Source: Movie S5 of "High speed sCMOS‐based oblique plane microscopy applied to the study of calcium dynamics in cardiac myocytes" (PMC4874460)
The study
The authors build a fast two-colour light-sheet microscope that uses one objective for illumination and detection. They use it to film calcium in single living heart muscle cells isolated from rats with heart failure after myocardial infarction and from comparison (AMC) rats, together with the cell membrane and its transverse tubules.

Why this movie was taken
It is an example of time-lapse 3-D imaging of one isolated myocyte, probably from a heart failure rat (inferred, not stated for the movie). Fluo-4 reports calcium (brighter when calcium rises) and Cellmask Orange stains the surface membrane and transverse tubules; the colours are not stated for the movie, but elsewhere in the paper they are green and red. Cells were paced at 1 Hz before imaging. Side-by-side panels are planes of the same volume at different depths, about 2.2 µm apart in the matching figure. Volumes are 40 ms apart; the printed clock runs from 6400 to 7960 ms. Scale bar probably 80 µm, as in that figure.

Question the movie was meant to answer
Does calcium change within the cell during this period, and if so where, at what depth and when?

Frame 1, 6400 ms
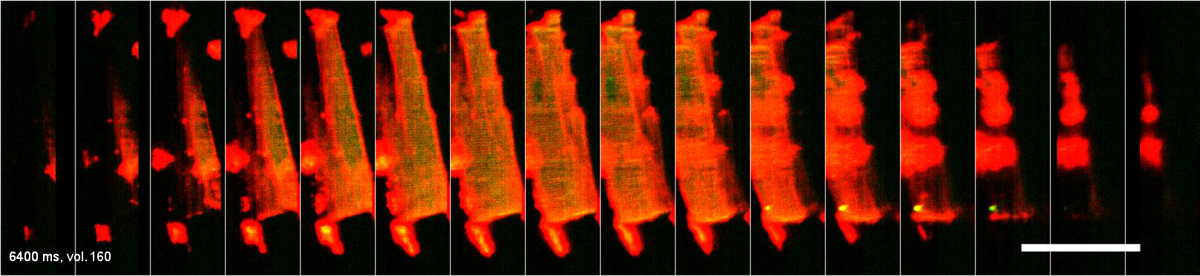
This is a single rat ventricular myocyte, a rod packed with sarcomeres. Its surface membrane normally dips inward at each Z-line as transverse tubules. In such cells, an action potential travelling down the tubules opens L-type calcium channels. The small influx triggers ryanodine receptors on the adjoining sarcoplasmic reticulum, so calcium rises almost synchronously throughout the cell. SERCA and sodium-calcium exchange then clear it. After infarction, tubules are often lost or disordered and release can become patchy or spontaneous, producing sparks or waves. Pacing preceded imaging, so the movie can test whether calcium moves without a stimulus, and at what depth.

At this moment the cell looks close to rest: Fluo-4 is low and fairly diffuse through the middle planes, with no wavefront. A slightly raised patch towards the narrower end, shared by two or three neighbouring planes, could be a small local release, though one frame cannot establish a baseline. Cellmask outlines the sarcolemma, and fine cross-striations in the interior fit a tubule network at sarcomere spacing. A tubule-poor patch that keeps some Fluo-4 signal is possibly a nucleus. Rounded, heavily stained lobes in the deeper planes are probably membrane blebs or attached debris, suggesting some damage. Small Fluo-4-bright spots near one blunt end could be local high calcium or trapped dye; whether they change will help decide.

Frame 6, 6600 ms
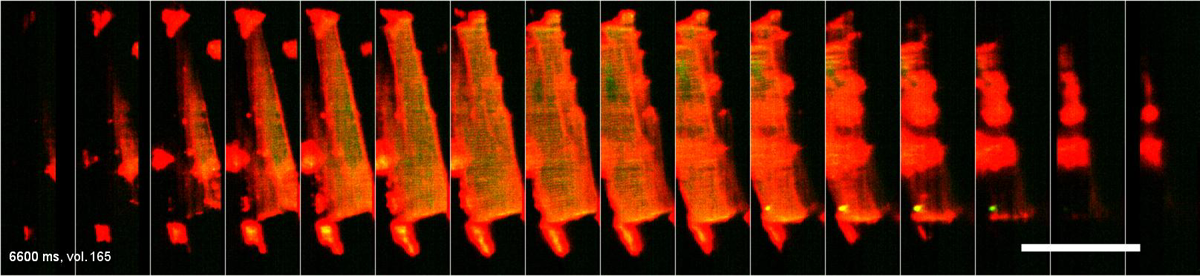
The myocyte is mostly at diastolic calcium but is sparking at several scattered sites. Brief Fluo-4 foci flare at different places along the cell from 6440 ms, including two clear ones at mid-to-shallow level at 6520 ms. Each spans two or three neighbouring planes and mostly lasts one volume. Appearing together in neighbouring planes argues against noise, and the lifetime fits calcium sparks: a few ryanodine receptors opening together, then closing as calcium diffuses away and SERCA takes it up. With 40 ms sampling, true peaks may be missed.

The largest event lies at mid-to-deep level, near the tubule-poor patch on its near-end side. Fluo-4 there climbs from 6480 ms, more than doubles by 6560 ms across about five planes, and keeps roughly half of its excess at 6600 ms, so it is probably a cluster of release sites that has not fully recovered.

None of these releases recruits the rest of the cell. No wave forms, and the Cellmask-stained striations and cell ends do not move, so there is no visible contraction. The bright spots near the blunt end persist almost unchanged, which favours trapped dye or a damaged, calcium-loaded compartment over repeated sparks.

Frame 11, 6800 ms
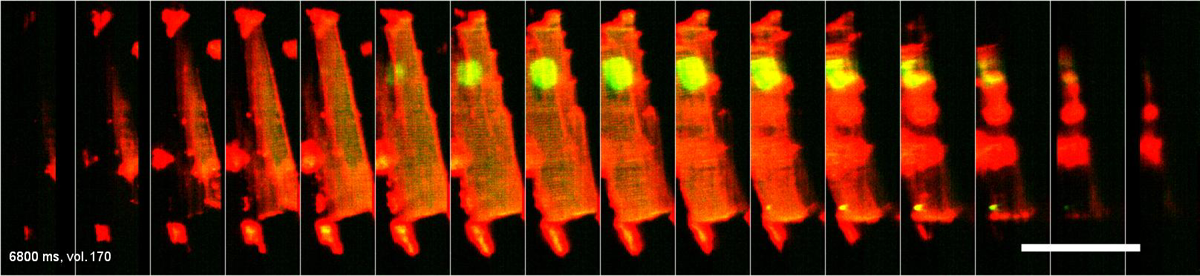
The myocyte now launches a spontaneous calcium wave beside the tubule-poor patch, about 7 µm along the cell from the earlier large release and so probably from a neighbouring group of release sites. Fluo-4 brightens there at 6640 ms in three or four mid-to-deep planes, then spreads outward in every direction. By 6800 ms it fills a rounded volume roughly 20 µm wide spanning about ten planes, and includes much of the patch. The front moves at roughly 50–100 µm/s if the scale bar is 80 µm, within the usual range for cardiac calcium waves.

A second focus, shallower and further along the cell, is almost as strong at 6640 ms but fades without spreading, and weaker sparks appear elsewhere. Local release is therefore common here, and ignition of neighbours is the rarer step.

The signal strengthens as it expands, so diffusion from one burst cannot explain it. Each ryanodine receptor cluster is probably igniting the next through calcium-induced calcium release. An action potential would raise calcium nearly everywhere at once, yet most of the cell stays at diastolic levels. An overloaded sarcoplasmic reticulum, sensitised receptors or calcium left by the earlier release could explain why this one propagates. The core has not begun to recover, and no clear shortening is visible.

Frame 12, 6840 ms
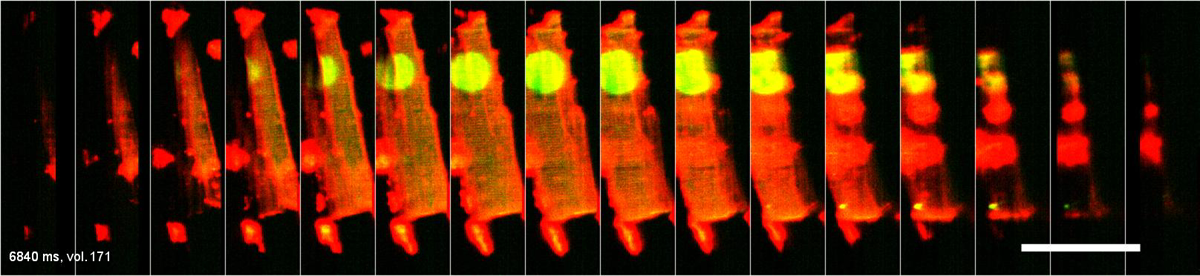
The calcium wave keeps regenerating and is now climbing into shallower planes while it widens, and the fired segment has just begun to shorten. Fluo-4 rises in two planes nearer the surface that were quiet at 6800 ms, and the faint focus in the next plane becomes a broad, bright disc. In the central planes the disc grows from about 20 to 28 µm across. That puts the front at roughly 80–110 µm/s in both directions, assuming the 80 µm bar and 2.2 µm spacing, though axial blur may exaggerate the spread in depth.

The disc stays nearly circular with a sharp edge and undiminished brightness. This fits ryanodine receptor clusters firing in sequence, along and across the fibre at similar rates, rather than calcium thinning out by diffusion. The core shows no recovery yet, so release still appears to outweigh SERCA uptake.

Beyond the front, calcium stays diastolic apart from one faint, brief spark well ahead of it. The near end has moved inward by 1–2 µm and the far end by up to about 1 µm, although the wave has reached neither. Active sarcomeres in the disc are probably pulling on the relaxed tissue on both sides.

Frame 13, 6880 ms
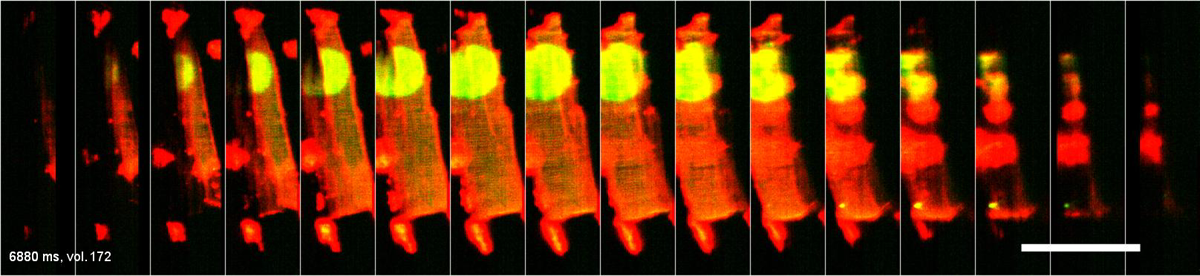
The calcium wave keeps igniting fresh tissue and is now running out of cell to cross sideways. In shallower planes the Fluo-4 front has reached the far lateral sarcolemma, and two more planes near the surface have joined in, one brightly and one faintly. The disc in the central planes widens from about 28 to 37 µm along the cell. That is roughly 100–120 µm/s per side, with a similar pace in depth, so the front is not weakening.

The shallow discs grow faster still, probably because those planes cut the cap of an expanding sphere, not because release there is quicker. With fewer unfired release sites left across the width, the wave should continue mainly as a front along the axis.

The sharp boundary with still-diastolic cytoplasm fits regenerative ryanodine receptor release. The core shows no clear recovery, so SERCA has not yet caught up. Contraction is now plain at the near end, which is drawn in by about 3 µm in the central planes, still ahead of the wave. The far end has shifted inward by only 1–2 µm, probably because a longer relaxed, stretchable segment lies between it and the active sarcomeres.

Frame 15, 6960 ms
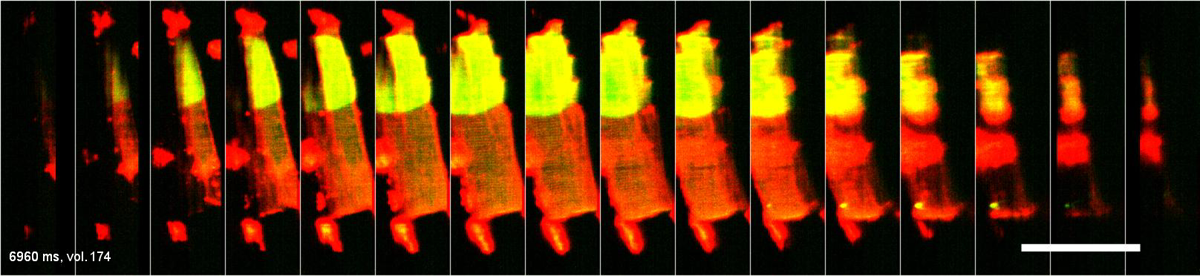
The calcium wave has now fired the near end of the myocyte and continues as a single front towards the opposite end. Fluo-4 reached the base of the strongly stained end cap by about 6920–6960 ms, and most of the cap itself is still dark for Fluo-4. The other front advances about 5 µm per volume, or roughly 130 µm/s, with no loss of brightness.

The fired segment contracts strongly. The near end is pulled inward from about 3 to 8 µm short of its resting position in the central planes, while the far end gains less than 1 µm. This fits calcium binding troponin C and cross-bridge cycling confined to the fired sarcomeres.

The remaining front has flattened from a curved edge into a nearly straight one across the cell, at similar positions through most depths. This fits release sites having fired out to the lateral membranes, leaving unfired ryanodine receptor clusters only ahead. One spark flares and dies in that unfired cytoplasm at 6920 ms without starting a second wave.

In deep planes, Fluo-4 rises into the upper part of a rounded lobe, making cytoplasmic continuity more likely than attached debris, although blur could contribute. The core stays bright, so net calcium clearance is not yet visible.

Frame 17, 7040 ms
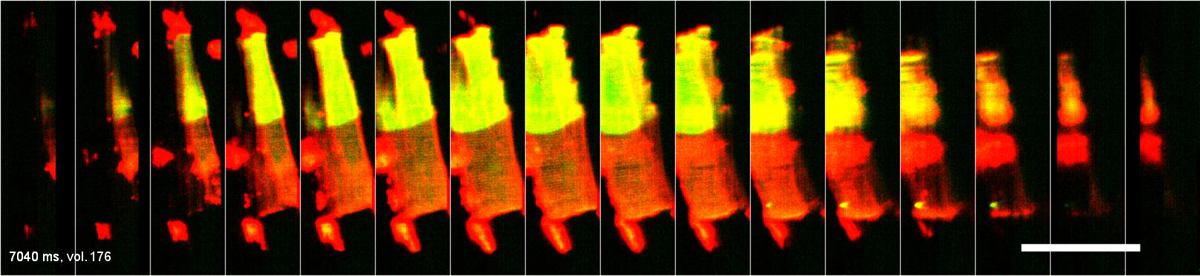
The calcium wave keeps regenerating down the cell, and the segment behind it nears full shortening. Fluo-4 advances about 5–6 µm per volume, roughly 140 µm/s, little changed from before and undimmed. The front is gently tilted rather than square across the cell. Cytoplasm beyond it stays diastolic, except for a small spark in two neighbouring planes at 7040 ms that the front has not yet reached.

At the near end, the stained tip draws inward by only about another 1 µm, reaching 8–9 µm from its resting position in the central planes, while the far end creeps in by half a micrometre or so to about 2 µm. The inward pull is therefore levelling off at the near end, probably as its sarcomeres reach a balance against internal load, with unfired sarcomeres ahead still relaxed. Fluo-4 now extends into the cap's base, so at least that part holds responsive cytoplasm.

Fluo-4 dims behind the front in the shallowest planes, through early SERCA and exchanger clearance or because the contracting surface leaves those planes. The upper deep lobe fills further; the next stays dark for Fluo-4.

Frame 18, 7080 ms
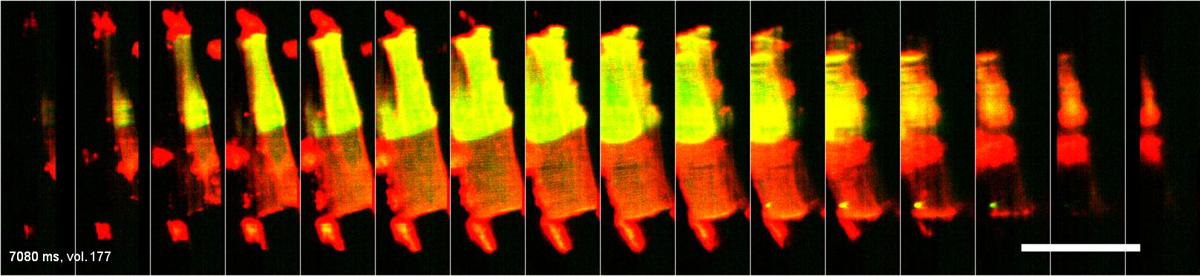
The calcium wave keeps firing the far half of the myocyte at an unchanged pace. Fluo-4 advances about 6 µm, or roughly 145 µm/s, and the front keeps its tilt and sharp edge with no weakening. In shallower planes it has now entered an elongated, Cellmask-poor strip without a visible delay. That fits ryanodine receptor clusters igniting one another from sarcoplasmic reticulum stores, which does not require dense tubules. The strip could instead be a nucleus that calcium enters passively, although faint cross-striations favour cytoplasm.

A side limb, split from the main body by a cleft in shallow planes but merging with it deeper, fires almost in step, so it is probably part of the same cell.

The activated segment bulges sideways by 1–2 µm just behind the front, and its serrated margin sharpens. Shortening sarcomeres probably thicken this segment while those ahead remain relaxed. The central core remains bright, so net clearance is still not evident there.

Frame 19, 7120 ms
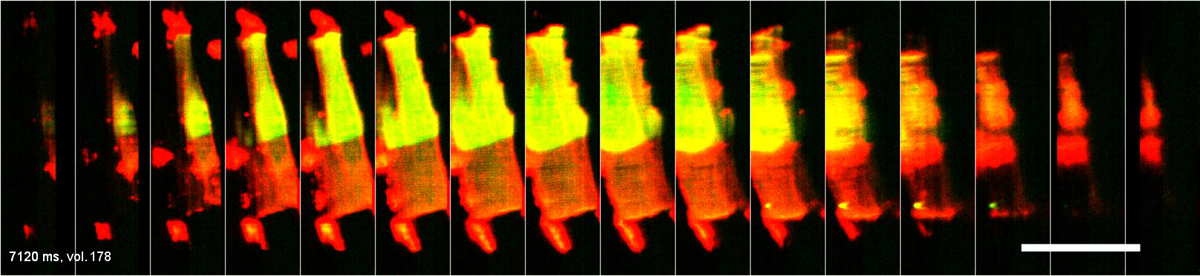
The calcium wave keeps firing the far half of the myocyte, while the tissue that fired earlier begins a clearer recovery near the cell's upper and lower surfaces. Fluo-4 advances another 5–6 µm at about the same speed, still sharp-edged and tilted, so ryanodine receptor clusters are still igniting one another. The front crosses part of the Cellmask-poor strip without stalling, and the strip beyond it stays dim. The side limb keeps pace, supporting one shared cytoplasm.

Behind the front, Fluo-4 fades first towards the near end in shallow planes, leaving the brightest signal as a band next to the front. The deep lobes also dim. Their Cellmask outlines stay in the same planes, so falling calcium now explains this better than movement out of plane. SERCA and sodium-calcium exchange probably now outpace release there. Central planes remain bright, so their clearance is later, or hidden by dye saturation.

The lateral bulge follows the front by about a micrometre or less. The near end, drawn in by 8 µm or more, eases back outward by just under 1 µm, perhaps the first relaxation of the earliest sarcomeres, while the far end holds nearly still.

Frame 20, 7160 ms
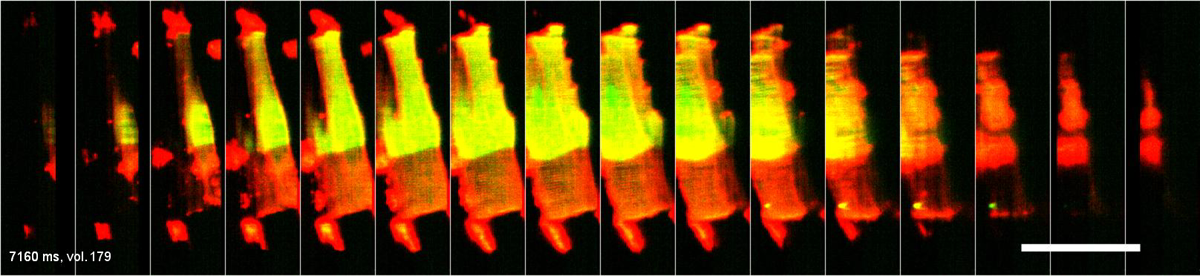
The calcium wave keeps igniting the far half of the myocyte, and a wave of recovery now follows it. Fluo-4 advances another 6 µm or so, roughly 150 µm/s, with the front still sharp and tilted, so ryanodine receptor clusters ahead remain ready to fire. It takes in more of the Cellmask-poor strip without slowing, and the side limb advances nearly in step.

Behind it, decline spreads from the near end and now reaches further into the central planes, where the near end is dimming. In one shallow plane the trailing edge moves about as far as the front, leaving an elevated band about 30 µm long. Each site there therefore stays high for about 0.2 s, which suggests clearance is timed locally from each site's release. SERCA probably does most of this, as it usually does in rat myocytes.

The near end, still about 7 µm inside its resting position, eases outward by only about half a micrometre, and the far end barely moves. Shortening therefore outlasts much of the calcium signal at the near end; local thickening still tracks the front.

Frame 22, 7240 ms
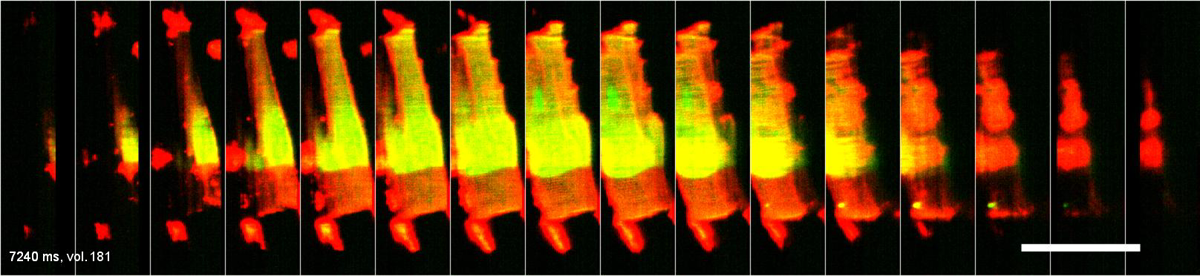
The myocyte's calcium wave still ignites the far part of the cell at about 150 µm/s, its front sharp and tilted, while recovery now clearly includes the central planes. Fluo-4 falls through much of the near half, leaving a high-calcium band roughly 40 µm long, or about 0.25–0.3 s at each site. SERCA and the exchanger therefore probably outpace release there.

The tubule-poor patch beside the initiation site is the exception. It keeps its Fluo-4 signal in about three neighbouring planes while the cytoplasm around it dims. This strengthens the case for a nucleus: in rat ventricular myocytes loaded with Fluo-4, nuclear calcium enters through nuclear pores and decays much more slowly, probably because it must diffuse back out before SERCA can take it up (PMC6373492). Calcium-independent dye differences could contribute.

A shoulder on the lateral membrane and the lower deep lobe shift about 1–2 µm towards the far end, while the upper lobe and both ends stay nearly still. The near end remains 6–7 µm inside its resting position. Shortening sarcomeres in the active band probably pull on the relaxing tissue behind them.

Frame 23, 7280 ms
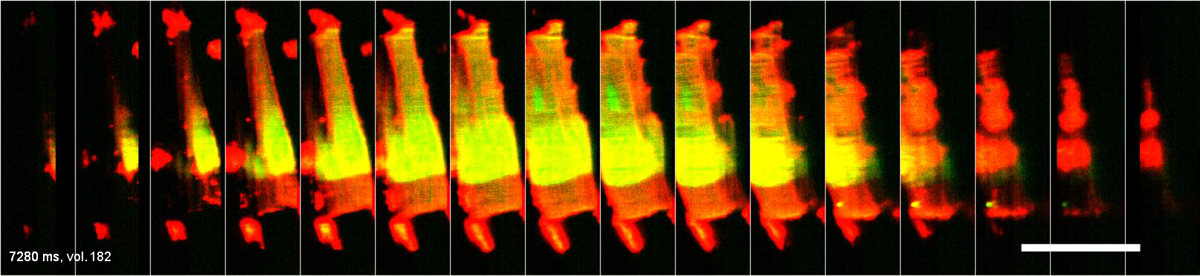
The calcium wave keeps igniting unfired cytoplasm, leaving only about 20 µm of quiet cell ahead in the central planes. Fluo-4 advances another 5–6 µm, still near 140 µm/s and undimmed. Ryanodine receptor clusters are therefore probably still well supplied by sarcoplasmic reticulum stores.

In deep planes, Fluo-4 moves past the lower lobe through a Cellmask-poor region, in step with the front above, while the lobe itself stays largely Cellmask-dominated. This could be weakly stained cytoplasm or blur from shallower planes, so it weakens the earlier case for cytoplasmic continuity with the lobes.

Recovery follows through the near half, where the presumed nucleus still keeps its signal. The far end and its bright spots, already drawn in by about 2 µm, shift together by another half micrometre, probably because active sarcomeres are now close enough to pull on them more strongly. The spots remain bright before the front arrives, so the wave is not causing their signal; trapped dye or a damaged compartment remains likely.

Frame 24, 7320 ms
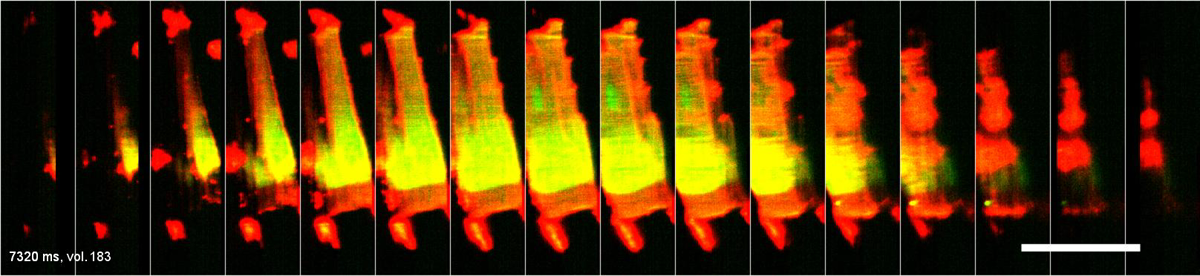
The calcium wave keeps firing its way into the last 15 µm or so of the myocyte, and the far end is now being pulled in faster while the near end relengthens. Fluo-4 advances another 5–6 µm, still near 140 µm/s and undimmed, so ryanodine receptor clusters near the far end probably still hold releasable stores. The Cellmask-poor region beside the lower lobe fires in step.

The far end, together with its bright spots, moves inward by another half to one micrometre, while the membrane shoulder behind the front stays almost still and the near end moves outward by nearly 1 µm. Spot and sarcolemma shifting together makes real contraction more likely than jitter: active sarcomeres probably pull on the relaxed tissue ahead as recovering tissue behind them lengthens.

Clearance keeps pace, with Fluo-4 falling at the band's trailing edge while the presumed nucleus stays raised. The front is now within several micrometres of the bright spots, which have not visibly changed, although saturated signal could hide a rise; trapped dye or an isolated compartment remains likely.

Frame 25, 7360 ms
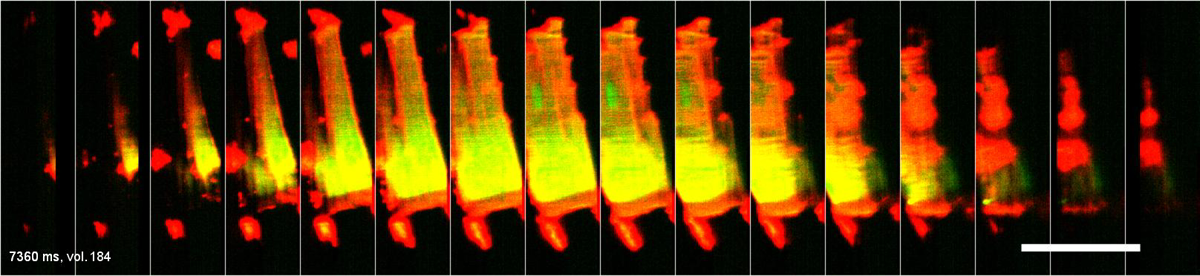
The calcium wave fires most of the remaining cytoplasm, leaving roughly 10 µm of the far end still quiet in the central planes. Fluo-4 advances about 4–6 µm, undimmed, so there is no clear sign of sarcoplasmic reticulum stores or ryanodine receptors failing near the end.

In a deep plane the front now meets the persistent bright spot. One plane deeper, the spot stays distinct and about as bright as before while Fluo-4 rises only in the cytoplasm beside it. That again favours trapped dye or an isolated compartment, although a saturated signal could hide a further rise.

The far end and spot move inward by about another 1 µm, continuing the pull in the same direction. The membrane shoulder and upper deep lobe further back drift the other way by under 1 µm as the near end relengthens by about 1 µm, and the lower lobe holds still. Shortening is therefore probably concentrated in the calcium-high segment, while the tissue it stretched earlier recoils. Clearance follows at the trailing edge, while the presumed nucleus remains raised.

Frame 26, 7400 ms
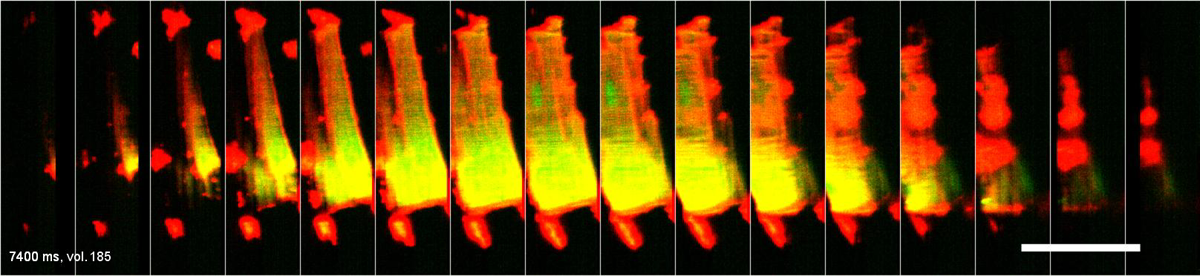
The calcium wave has now nearly run out of myocyte. Fluo-4 advances another 4–5 µm, still bright and close to the recent pace, so ryanodine receptor clusters fire almost to the terminal membrane. In the central planes only a Cellmask-rich rim a few micrometres wide stays low in Fluo-4. That is thicker than membrane alone, so it probably includes the last unfired cytoplasm. In shallow planes the side limb fills to about the same level, though more dimly.

The far end draws inward by roughly 1 µm, and the stained appendage beyond it follows. This fits shortening of the newly activated sarcomeres, with the appendage physically attached. Its Fluo-4-positive core barely changes, so it probably lies outside the responsive cytoplasm.

Fluo-4 keeps falling at the band's trailing edge. With almost no unfired cytoplasm left ahead, the band should now shrink from behind as SERCA and sodium-calcium exchange outpace release; the presumed nucleus still lags.

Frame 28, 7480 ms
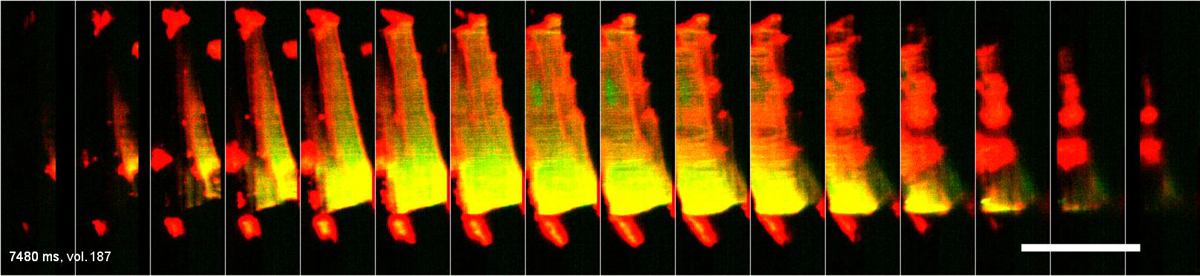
The calcium wave has reached the far terminal membrane, so no visible unfired cytoplasm remains and clearance now dominates. By 7440 ms the Fluo-4 signal fills the terminal rim that was still low at 7400 ms. The side limb in shallow planes also fires to its tip.

With no new release ahead, the high-calcium band shrinks from behind, from just over 40 to about 33 µm in the central planes. Its trailing edge moves at roughly 140 µm/s, close to the front's former speed, which again fits SERCA and sodium-calcium exchange clearing each site on its own schedule. The presumed nucleus still lags.

The far end and appendage draw in by about another 1–1.5 µm, slowing as they go, and reach their greatest inward displacement, about 5 µm in the central planes, although calcium there remains high. Sarcomeres may be nearing a balance against internal load. The near end has meanwhile relengthened to within about 2 µm of rest, so shortening has passed along the cell behind the wave. The appendage's core stays unchanged, supporting its isolation from the responsive cytoplasm.

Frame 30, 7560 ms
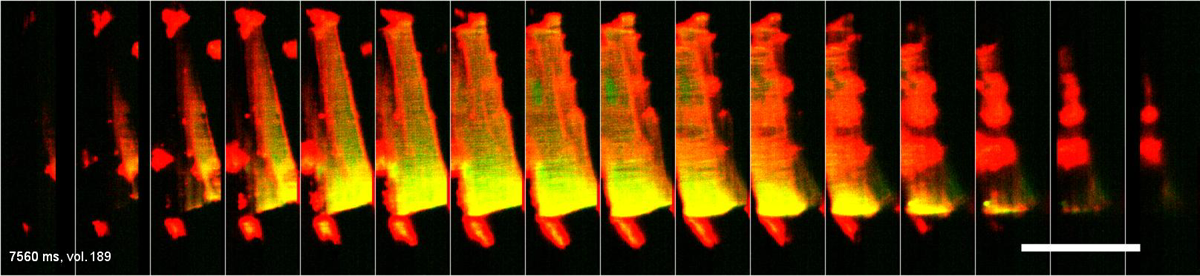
The myocyte is clearing the wave's last high-calcium segment, and its far end begins to relengthen. The Fluo-4 band in the central planes shrinks from about 33 to 25 µm, its trailing edge now moving at roughly 100–120 µm/s, a little slower than the front did. The last sites to fire still recover in turn, as expected if SERCA and sodium-calcium exchange act locally. Fluo-4 also falls in the side limb and in the weakly stained region beside the lower deep lobe. A small pocket against the lateral membrane lags, perhaps through slower local clearance.

The far end and its appendage move outward by about 1 µm over two volumes, reversing their earlier inward drift. The same reversal appears in several planes, and fits elastic recoil as cross-bridges detach behind the band; calcium at the tip itself is still high.

In a deep plane the persistent bright spot stands out again as its surroundings dim, favouring trapped dye or an isolated compartment. The presumed nucleus still lags, and no second wave starts.

